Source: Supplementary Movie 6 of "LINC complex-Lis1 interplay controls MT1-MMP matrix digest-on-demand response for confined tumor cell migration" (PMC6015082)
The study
The authors film human breast carcinoma cells (MDA-MB-231) invading 3D type I collagen gels of small or large pore size. They ask how the nucleus, its link to the centrosome and microtubules, and the matrix-degrading enzyme MT1-MMP relate to each other during migration. Lis1 is a regulator of the motor dynein.

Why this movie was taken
It is the Lis1 knockdown condition (label siLIS1), in small-pore collagen polymerised at 37 °C. H2B-GFP (green) marks the nucleus; MT1-MMP-mCherry (red) marks MT1-MMP-containing storage endosomes; fluorescent collagen I is shown in blue (its printed label is cyan). Single panel, spinning-disk confocal z-stacks, one time point every 5 min, 128 frames. The printed clock runs from 00:00:00 to 00:10:35; with the 5 min interval this reads as 10 h 35 min. A scale bar is drawn; its length is not stated for this movie (10 µm in the companion movies).

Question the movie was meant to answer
In a Lis1-silenced cell in small-pore collagen, where are the MT1-MMP endosomes relative to the nucleus and its direction of movement over time?

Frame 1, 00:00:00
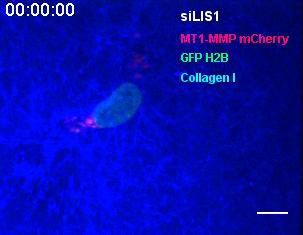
A breast carcinoma cell sits in a collagen mesh whose pores are probably narrower than its nucleus, the stiffest and bulkiest part it must move. Such cells can squeeze the nucleus through or widen the gap with MT1-MMP, a membrane-anchored collagenase held in late endosomal stores and delivered to the surface along microtubules. In other work, dynein, which needs Lis1 for full activity, draws these endosomes toward the centrosome and also helps couple the centrosome to the nuclear envelope. Silencing Lis1 therefore tests whether that linkage is needed to keep the protease stores ahead of the nucleus, where the matrix resists it.

At the start, the H2B-labelled nucleus is elongated and slightly bent, tapering toward one end, which suggests confinement or pulling, though one frame cannot show which. Most MT1-MMP endosomes cluster tightly against the tapered pole and trail outward from it, so knockdown has not simply dispersed them. A fainter, looser group lies beyond the opposite, rounded pole; it may belong to this cell's other end or to a neighbour, since the cell outline is unlabelled. Collagen strands fan out from the nuclear region, perhaps under cell traction. Whether the main cluster is in front or behind depends on which way the nucleus moves, which is not yet known.

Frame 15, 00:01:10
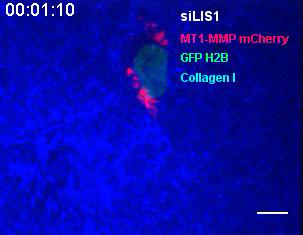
The nucleus moves away from its main MT1-MMP store, so most of these endosomes are now behind or beside it, where they are poorly placed to clear collagen ahead. It advances rounded pole first, by about four-fifths of a nuclear length in total, nearly four-fifths of that in the first 25 min, then nearly stalls. As it advances it shortens and swings its long axis round by almost 50 degrees, consistent with rear constriction easing and the bulk entering a roomier space, perhaps a pre-existing gap.

The main cluster follows close behind the rear pole, so the endosomes remain associated with the nuclear region despite Lis1 silencing. By 01:00 some line up along one nuclear flank. The fainter group keeps ahead of the nucleus and brightens, partly perhaps by coming into focus; moving with it, this group probably belongs to the same cell rather than a neighbour. The stores are thus split: at 01:10 roughly a quarter of the endosome signal lies ahead, with the rest shared between flank and rear. That fits weakened dynein-dependent positioning, though one cell without a control cannot prove it.

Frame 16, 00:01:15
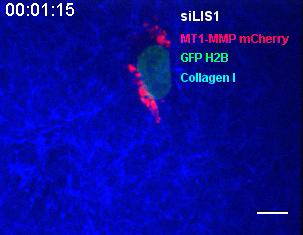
The nucleus stays nearly stalled while the rear MT1-MMP endosomes tighten into a narrower file. Over these 5 min the H2B-labelled nucleus shifts sideways and back by only a few percent of its length. The rear store was already tapering, with beads along one nuclear flank and a faint tail behind the rear pole; the tail now becomes continuous and distinct but reaches only slightly farther back. That shape probably reflects endosomes strung along microtubules, or squeezed with the cytoplasm into a narrow passage between nucleus and collagen and into a thin tail. A small change of focus could sharpen the file, since the collagen texture also changes.

The smaller group remains just ahead of the leading pole, and no endosomes are seen passing from the rear store to join it. The split therefore persists: Lis1-depleted cytoplasm still lets endosomes shift locally, but this step does not bring the larger store in front of the nucleus.

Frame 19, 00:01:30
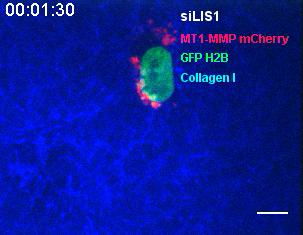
The cell draws its trailing MT1-MMP endosomes in against the nucleus, while the nucleus itself makes no forward progress. The tail of the endosome file thins by 01:20 and is gone by 01:25, leaving the store cupped around the rear pole and along one flank. Retraction of a thin cell rear, carrying its endosomes with it, would explain this. Transport toward the centrosome by residual dynein is another possibility, and neither the cell edge nor the centrosome is labelled to decide; some of the tail may also have left focus. Either way, Lis1 depletion has not stopped endosomes gathering close to the nucleus.

The foremost flank endosomes creep slightly forward, but most of the rear store stays put, and the smaller leading group remains just ahead, looser and dimmer. The stall therefore continues with the larger store still behind. The abrupt rise in H2B signal, without a matching change in nuclear size, is more likely a detection or focus change than chromatin condensation.

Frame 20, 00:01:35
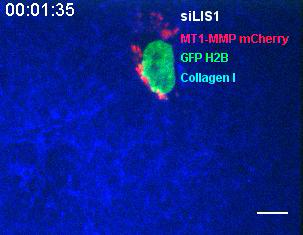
The nucleus resumes its advance, moving about an eighth of its length toward the smaller MT1-MMP group in 5 min, while the nearby collagen pattern stays roughly in place. Its rear narrows and its endosome-lined flank becomes slanted, so it is probably being drawn forward past lateral resistance or pushed by a contracting rear; neither force is visible here.

Both endosome stores travel with it. The leading group keeps its short distance ahead, and the rear-pole endosomes keep pace, as expected if the whole cell body is moving. The foremost flank endosomes go further than the nucleus, closing on its leading end, so some local transport or cytoplasmic flow along the nuclear side persists despite Lis1 silencing. They have not passed the front, however, and most of the store still lines the flank and rear pole. This step therefore happens without the larger store in front, although the leading group could still supply some protease there.

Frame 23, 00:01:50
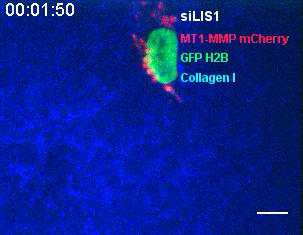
The cell carries its nucleus forward again, but the advance slows steadily: the nucleus covers about a fifth of its length in 15 min, more than half of it in the first 5. Its length barely changes, so this step needs little further squeezing; the slowing could reflect renewed collagen resistance or weaker pulling, and neither is measured.

The MT1-MMP stores mostly travel with the nucleus. The leading group stays close ahead, and the flank endosomes form a beaded row that keeps pace but no longer gains on the front, so their earlier lead was only a brief local shift. The rear-pole endosomes detach slightly from the nucleus by 01:45, and at 01:50 a thin tail reappears behind them. It reaches farther back than the signal visible at 01:45, suggesting rearward transport along microtubules or stretching within a thin cell rear, though entry into focus is possible. The larger store remains beside and behind the nucleus.

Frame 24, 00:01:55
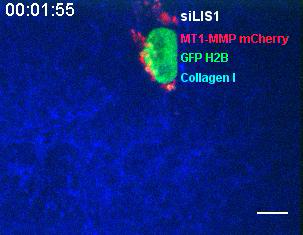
The nucleus has come to rest again, with its front and rear poles almost where they were 5 min ago, so the slowing seen since 01:35 ends in another pause. Its outline hardly changes, which gives no sign of a new squeeze through the collagen.

The MT1-MMP endosomes remain mobile around it. The thin rear tail is gone, and the rear-pole endosomes sit as a compact clump just behind the nucleus. A tail that lasts for only one frame weakens my suggestion of sustained rearward transport; a briefly stretched cell rear that recoiled, short back-and-forth movement on microtubules, or passage through focus fits better. Along the flank, more beads overlap the nuclear edge, probably lying above or below it, and the foremost few edge slightly forward. The leading group also shifts a little ahead while the nucleus does not follow.

Local endosome movement thus continues without Lis1, but most of the store stays beside and behind the nucleus.

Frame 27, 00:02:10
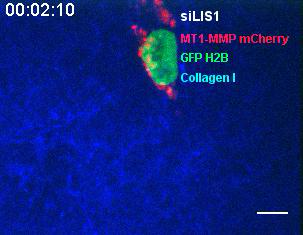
The nucleus remains stalled, ending if anything a few percent of its length farther back, while the MT1-MMP endosomes around it keep moving. Within the rear store, a small clump pulls away from the nucleus by 02:05, about a quarter of a nuclear length back and trailing a short thread, then returns most of the way by 02:10. This supports a repeated rear excursion rather than steady rearward transport. Bidirectional motor movement along microtubules or a thin cell rear stretching and recoiling could both produce it; neither structure is labelled.

At the other end of the flank row, a spur of endosomes angles outward from the nuclear shoulder. Its tip creeps forward until it is level with, or just past, the front pole, helped slightly by the nucleus settling back. Some endosomes from the larger store can therefore reach the front without Lis1, probably within a side protrusion, but most still line the flank and rear. This local gain brings no nuclear advance here.

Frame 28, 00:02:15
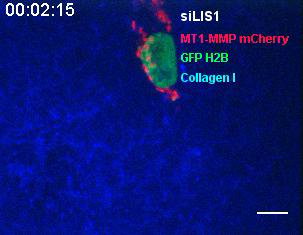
The nucleus slips back by about a twentieth of its length toward its larger MT1-MMP store, continuing the slight retreat seen in the previous note. The nearby collagen texture stays roughly in place, so this is probably movement within the matrix rather than drift of the gel. A brief loss of forward pull, or elastic recoil from collagen resisting the front, could explain it; neither force is visible.

The endosomes do not all follow. The spur at the nuclear shoulder extends slightly farther forward, so its tip is now clearly past the front pole, partly because the nucleus has backed away. This supports a side protrusion or microtubule track that carries endosomes independently of the nucleus despite Lis1 silencing. The nearest leading endosomes settle back with the nucleus, while the rear endosomes gather into a compact clump displaced sideways, still joined to the rear pole by a short file. Most of the store remains beside and behind the nucleus. The dimmer H2B signal, with little change in nuclear size, probably reflects focus or detection.

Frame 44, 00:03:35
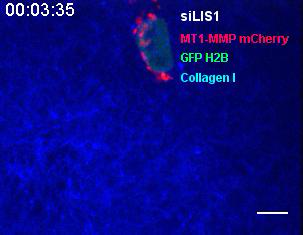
The nucleus reverses its slight retreat and advances by just over a quarter of its length in 80 min. Most of this gain comes by 02:55, followed by a near stall and a small further step by 03:35. It narrows slightly at most, so it probably meets little new squeezing.

The larger MT1-MMP store is carried along. A compact clump stays at the rear pole, stretching into a short tail at 02:40 before rounding up again, while flank beads, including a hook-shaped group overlying the nucleus, keep almost the same place relative to it. This suggests tethering near the nucleus or transport with the surrounding cytoplasm, despite Lis1 silencing.

The separate spur is no longer evident; the nucleus has drawn level with its former tip, and endosomes now crowd the front shoulder and edge of the front pole. Some protease store is therefore well placed near the front, but much remains beside and behind. The leading group is leaving the field, so its apparent loss cannot be interpreted.

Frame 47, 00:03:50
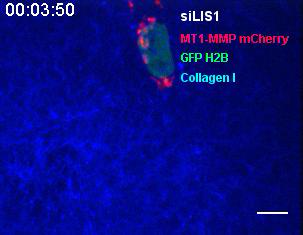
The nucleus slips backward again, undoing part of its recent advance: both poles hold until 03:40, then retreat by about a tenth of a nuclear length while the collagen texture stays in place. Nuclear length barely changes, so it is being displaced whole rather than compressed, perhaps through lost forward pull or elastic recoil. This second reversal fits repeated pulling without sustained passage, though neither force is visible.

The rear MT1-MMP clump moves back with the nucleus. It briefly spreads around the rear pole at 03:40, then becomes a looser cluster, and the file connecting it to the flank beads disappears by 03:45, through redistribution or loss of focus. The hook-shaped flank group barely retreats, so the nucleus slides past it. This weakens my suggestion that flank endosomes are tethered to the nucleus; attachment to microtubules or to slower-moving cytoplasm fits better. Some leading endosomes re-enter the field, confirming that the group had not vanished. The stores remain split between front, flank and rear.

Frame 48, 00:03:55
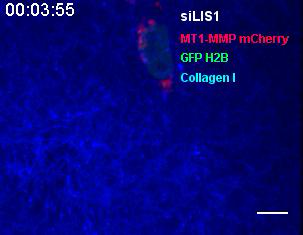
The nucleus stays stalled after its slip. Its rear pole settles back by at most a few percent of a nuclear length, too little to count as another retreat, and it keeps its length and tilt. The backward movement has therefore largely ended, with no sign of renewed forward pull or fresh squeezing.

The MT1-MMP endosomes rearrange only locally. The rear cluster, which had splayed around the pole, narrows to a compact clump pointing away from the nucleus, as if gathered into the base of a thin cell rear. Along the flank, the hook that overlay the nucleus gives way to a row along its edge, through short-range movement or a different optical depth. H2B and MT1-MMP signals dim together, so this is probably focus or detection rather than loss of endosomes.

Endosomes still occupy the front shoulder, flank and rear; none visibly crosses from rear to front in this Lis1-silenced cell.

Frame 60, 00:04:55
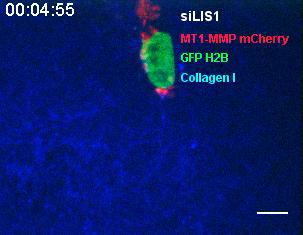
The nucleus advances, then is pulled or recoils back, ending about a sixth of its length behind where it began. It gains roughly a seventh of a length by 04:35, slips slightly by 04:45, then drops back by over a fifth of its length in 10 min, the sharpest reversal so far. Nearby collagen does not shift backward with it, and nuclear length barely changes, so the nucleus again moves whole within the matrix. Loss of front adhesion or contraction toward the rear would explain this.

The MT1-MMP stores largely retreat too. A thread of endosomes reaches nearly half a nuclear length behind the rear pole at 04:50, perhaps within a brief protrusion on that side, and is gone 5 min later. The rear endosomes otherwise keep pace, flattening into a cap against the rear pole, and flank beads remain alongside. The leading group re-enters the field, joined by scattered endosomes to the front shoulder, suggesting the front cytoplasm withdraws as well. The visible signal is now split about evenly between front, flank and rear, with part of the front group probably still out of view, whereas at 01:35 about a quarter of it lay in front. Protease stores at the front are therefore not enough, here, to secure nuclear advance.

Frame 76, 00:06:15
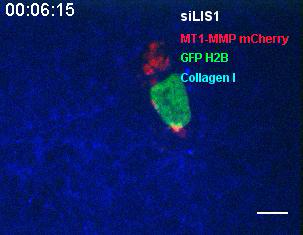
The cell turns its backward slips into a sustained reversal: the nucleus travels about three-quarters of its length back, with about 60% of that journey complete by 05:20, then slows and stalls from about 06:00. Most nearby collagen moves far less, so the cell body itself is moving, probably through lost front adhesion, rear contraction or a switch in polarity. The nucleus tilts and tapers toward its new direction of travel, as if that end were being pulled or entering a narrower gap.

Reversal swaps the roles of the MT1-MMP stores. The compact cluster now leads, extending thin threads ahead between about 05:25 and 05:40 before gathering against the nucleus, possibly in a short-lived protrusion. The former leading group trails, now fully in view. It holds about half of the endosome signal by 06:15, against about a quarter in the leading cluster, while flank beads become sparse. Part of this shift from the earlier balance is simply the group returning to view; endosomes moving from flank to front shoulder before the reversal may account for some of the rest. Without Lis1, the split stores largely keep their nuclear sides rather than reorganising toward the new front.

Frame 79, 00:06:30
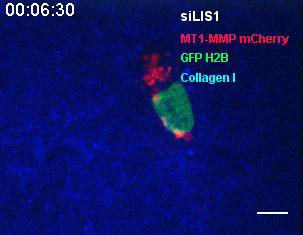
The nucleus ends its stall and resumes its reversed journey, moving about a seventh of its length in 15 min, with more of the gain in the last 5. Reference points in the collagen stay put, so this is movement through the matrix. The nucleus keeps its tapered shape and shows no clear new squeezing, so renewed rear contraction or pull toward the new front is probably enough.

The larger MT1-MMP group follows behind and draws in slightly at its far end, with a few endosomes linking it to the nuclear corner, consistent with a cell rear retracting as the body advances. The small leading cluster spreads into a two-lobed cap against the front pole. Flank beads outpace the nucleus by roughly a fifth of its length, approaching that cap. Short-range transport or cytoplasmic flow toward the new front thus persists in this Lis1-silenced cell, but the larger store stays behind.

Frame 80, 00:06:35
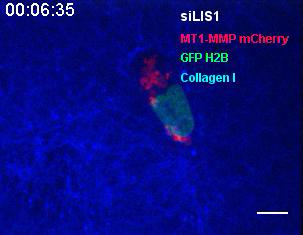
The nucleus continues its reversed advance with a small step of about a twentieth of its length. Its front pole moves more than its trailing edge, so it lengthens slightly, as if pulled from the front or lightly held behind, though a stretch this small is near the limit of what can be measured. A collagen landmark ahead shifts mainly sideways, so drift does not readily explain the forward step.

The last clear flank endosomes again outrun the nucleus and reach the edge of the leading cap, confirming short-range movement toward the new front despite Lis1 silencing. The larger trailing MT1-MMP group follows at least as fast as the nucleus, consistent with a retracting rear. It sits in a collagen-poor pocket with a brighter rim, probably the space occupied by the cell rear or just vacated by it. Whether this pocket was opened by proteolysis or by pushing is unclear. Collagen signal rises while H2B dims, probably a focus or detection change. The larger store remains behind.

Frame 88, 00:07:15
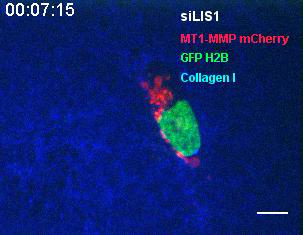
The cell continues its reversed migration, carrying its nucleus forward by about a third of its length in 40 min. The nucleus advances until 06:50, nearly pauses from 06:55 to 07:00, then moves again. A collagen spot once well ahead of the front pole stays nearly in place until the nucleus reaches it, so this is real passage through the matrix. The nucleus shows no marked narrowing.

Part of the leading MT1-MMP cap separates by 06:50 and travels past that spot, reaching about a third of a nuclear length ahead by 07:00, while another part stays at the nuclear corner. The nucleus then closes the gap as the clump settles back, as if a protrusion extended, anchored and pulled; its membrane is unseen. Flank beads reappear and by 07:15 form a thin row linking both stores, a possible supply route along the nucleus despite Lis1 silencing, though no bead can be followed along its full length. The larger store keeps pace, but still behind. The stronger H2B signal probably reflects detection.

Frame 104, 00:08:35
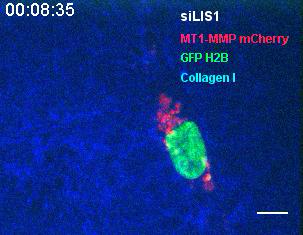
The cell keeps moving in its reversed direction, carrying its nucleus forward by a little over a third of its length in 80 min. Most of this comes by 07:55; the nucleus then slips back by under a tenth before regaining that ground by 08:35. A collagen spot that was at the front pole comes to overlap the nucleus and stays nearly fixed during the slip, so the nucleus probably slides above or below it rather than pushing it ahead. The nuclear outline shows no marked squeezing.

The larger MT1-MMP store follows behind. The flank row breaks into two: its foremost bright endosomes, at the nuclear corner, round the front pole and merge with the separated leading clump by about 07:50, while the remaining beads stay near the trailing store. The flank therefore adds to the leading group at its front end only, and no bead is seen to travel its whole length. A second streak overlying the nucleus lengthens toward the front and at 08:10 forms a nearly continuous file with the leading group, then is gone 5 min later, another possible delivery path above or below the nucleus. The leading group shifts to the opposite front shoulder, draws level with the pole during the slip, then extends ahead again, perhaps within a redirected protrusion. The Lis1-silenced cell thus still advances with only about a quarter of its visible store in front.

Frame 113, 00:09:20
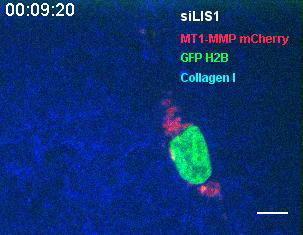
The cell makes a short further advance in its reversed direction, then stalls. The nucleus gains about a seventh of its length by 09:00, eases back by a few percent at 09:05, and then holds, while the coarse collagen texture stays put. It keeps its blunt shape, with no sign of new squeezing.

The leading MT1-MMP group enlarges as it stretches forward: its share of the visible endosome signal rises from about a quarter to more than a third, almost entirely by 08:50, while the share beside the nucleus falls. Endosomes at the front shoulder have therefore probably moved ahead of the pole, leaving the group now wholly in front. It draws out into a file by 08:50 and sends a faint thread well ahead at 09:00, then gathers just in front of the nuclear pole. This extend-and-recoil behaviour again suggests a narrow protrusion that is transiently pulled or stabilised, although its membrane is unlabelled.

The larger store stays behind and keeps its share of just under half. It draws closer to the rear pole by 09:10, then thins into a short tail, through stretching or loss of focus. Lis1 silencing still permits front-directed shifts, but no endosomes visibly cross from the rear store.

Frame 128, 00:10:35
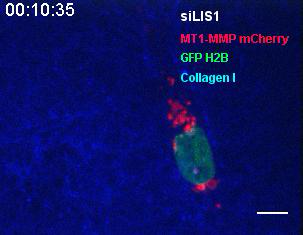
The cell ends the movie with another aborted reversal: the nucleus slips back by about a fifth of its length up to 10:10, then regains that ground by 10:35, for no net advance. The coarse collagen texture stays roughly in place and the nucleus keeps its blunt shape, so lost front pull or rear contraction followed by re-anchoring is likelier than deep squeezing.

The small leading MT1-MMP group retreats with the nucleus, narrows to a file at 10:00, and finally caps the front pole with a bead ahead. A spot overlying the nucleus moves forward faster than the nucleus after 10:20, suggesting local transport above or below it. The larger store stays behind, and some endosomes lag in a trailing tail. The dimmer H2B and crisper puncta probably reflect detection.

Overall, Lis1 silencing leaves endosomes mobile and near the nucleus, but this cell never gathers them into one front store. That fits impaired dynein-dependent positioning, but without a control cell it remains an inference.

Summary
An invading cell must get its bulky nucleus through collagen, by squeezing it or by widening the gap with MT1-MMP delivered from endosomes. In other work, dynein, which needs Lis1 for full activity (PMC8824474), gathers these stores near the centrosome and helps couple the centrosome to the nucleus.

In this Lis1-silenced cell, the nucleus first advanced about four-fifths of its length, mostly by 00:25, shortening and rotating as it left its bright endosome cluster behind. It then stalled, gained about another half length in steps between 01:30 and 03:35, and repeatedly slipped back. From about 04:40 it reversed, moving quickly until 05:20, stalling near 06:00–06:15, then advancing intermittently to about 09:00. A last slip, to 10:10, was recovered by 10:35. After the opening move it tapered somewhat during the reversal but gave no clear sign of deep squeezing.

MT1-MMP endosomes stayed mobile and near the nucleus, but split between its two ends and one flank. Their forces, microtubules and proteolytic activity were not visible.

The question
The endosomes lie on both sides of the nucleus, without a lasting concentration ahead. During the early advance about a quarter of the endosome signal was in front, the rest beside and behind; from about 02:00 part of the front group was out of view. After the reversal roughly half of the visible signal trailed the nucleus, while the leading group held about a fifth to, at most, two-fifths. Endosome position is therefore poorly matched to nuclear direction in this cell. In the companion film of a cell without knockdown, in collagen also polymerised at 37 °C, most endosomes lay ahead of the nucleus while it advanced, and after that cell turned back they gathered on the new front side within about two hours. The contrast supports a role for Lis1, but it compares one cell with one cell. Control siRNA, knockdown verification and many tracks are still needed, and the centrosome is unlabelled.

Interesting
First, the stores largely kept their nuclear sides through reversal, so the smaller one became the leader, and the larger one still trailed almost six hours later. The cell without knockdown re-polarised its endosomes after turning, which suggests that Lis1 silencing slows or blocks this step; the observation is firm, the cause uncertain. Tracking the centrosome, microtubules and endosomes through reversals in control and Lis1-silenced cells would test it.

Second, some endosomes moved independently of the nucleus: it slid past flank endosomes around 03:45, they outpaced it around 06:30, and a bright group rounded the front pole between 07:15 and 07:50 to join the leading clump. This argues against rigid nuclear tethering, with moderate confidence; microtubule transport or cytoplasmic flow could explain it. Faster volumetric imaging with labelled microtubules, plus acute kinesin or dynein inhibition, could separate these.

Third, the nucleus slipped back with little length change, most sharply at 04:45–04:55. Lost front adhesion, rear contraction or elastic recoil could displace it whole. The slips are well supported, their mechanism is not. Labelled adhesions and myosin, collagen displacement tracking and local laser cutting of the front or rear would help.

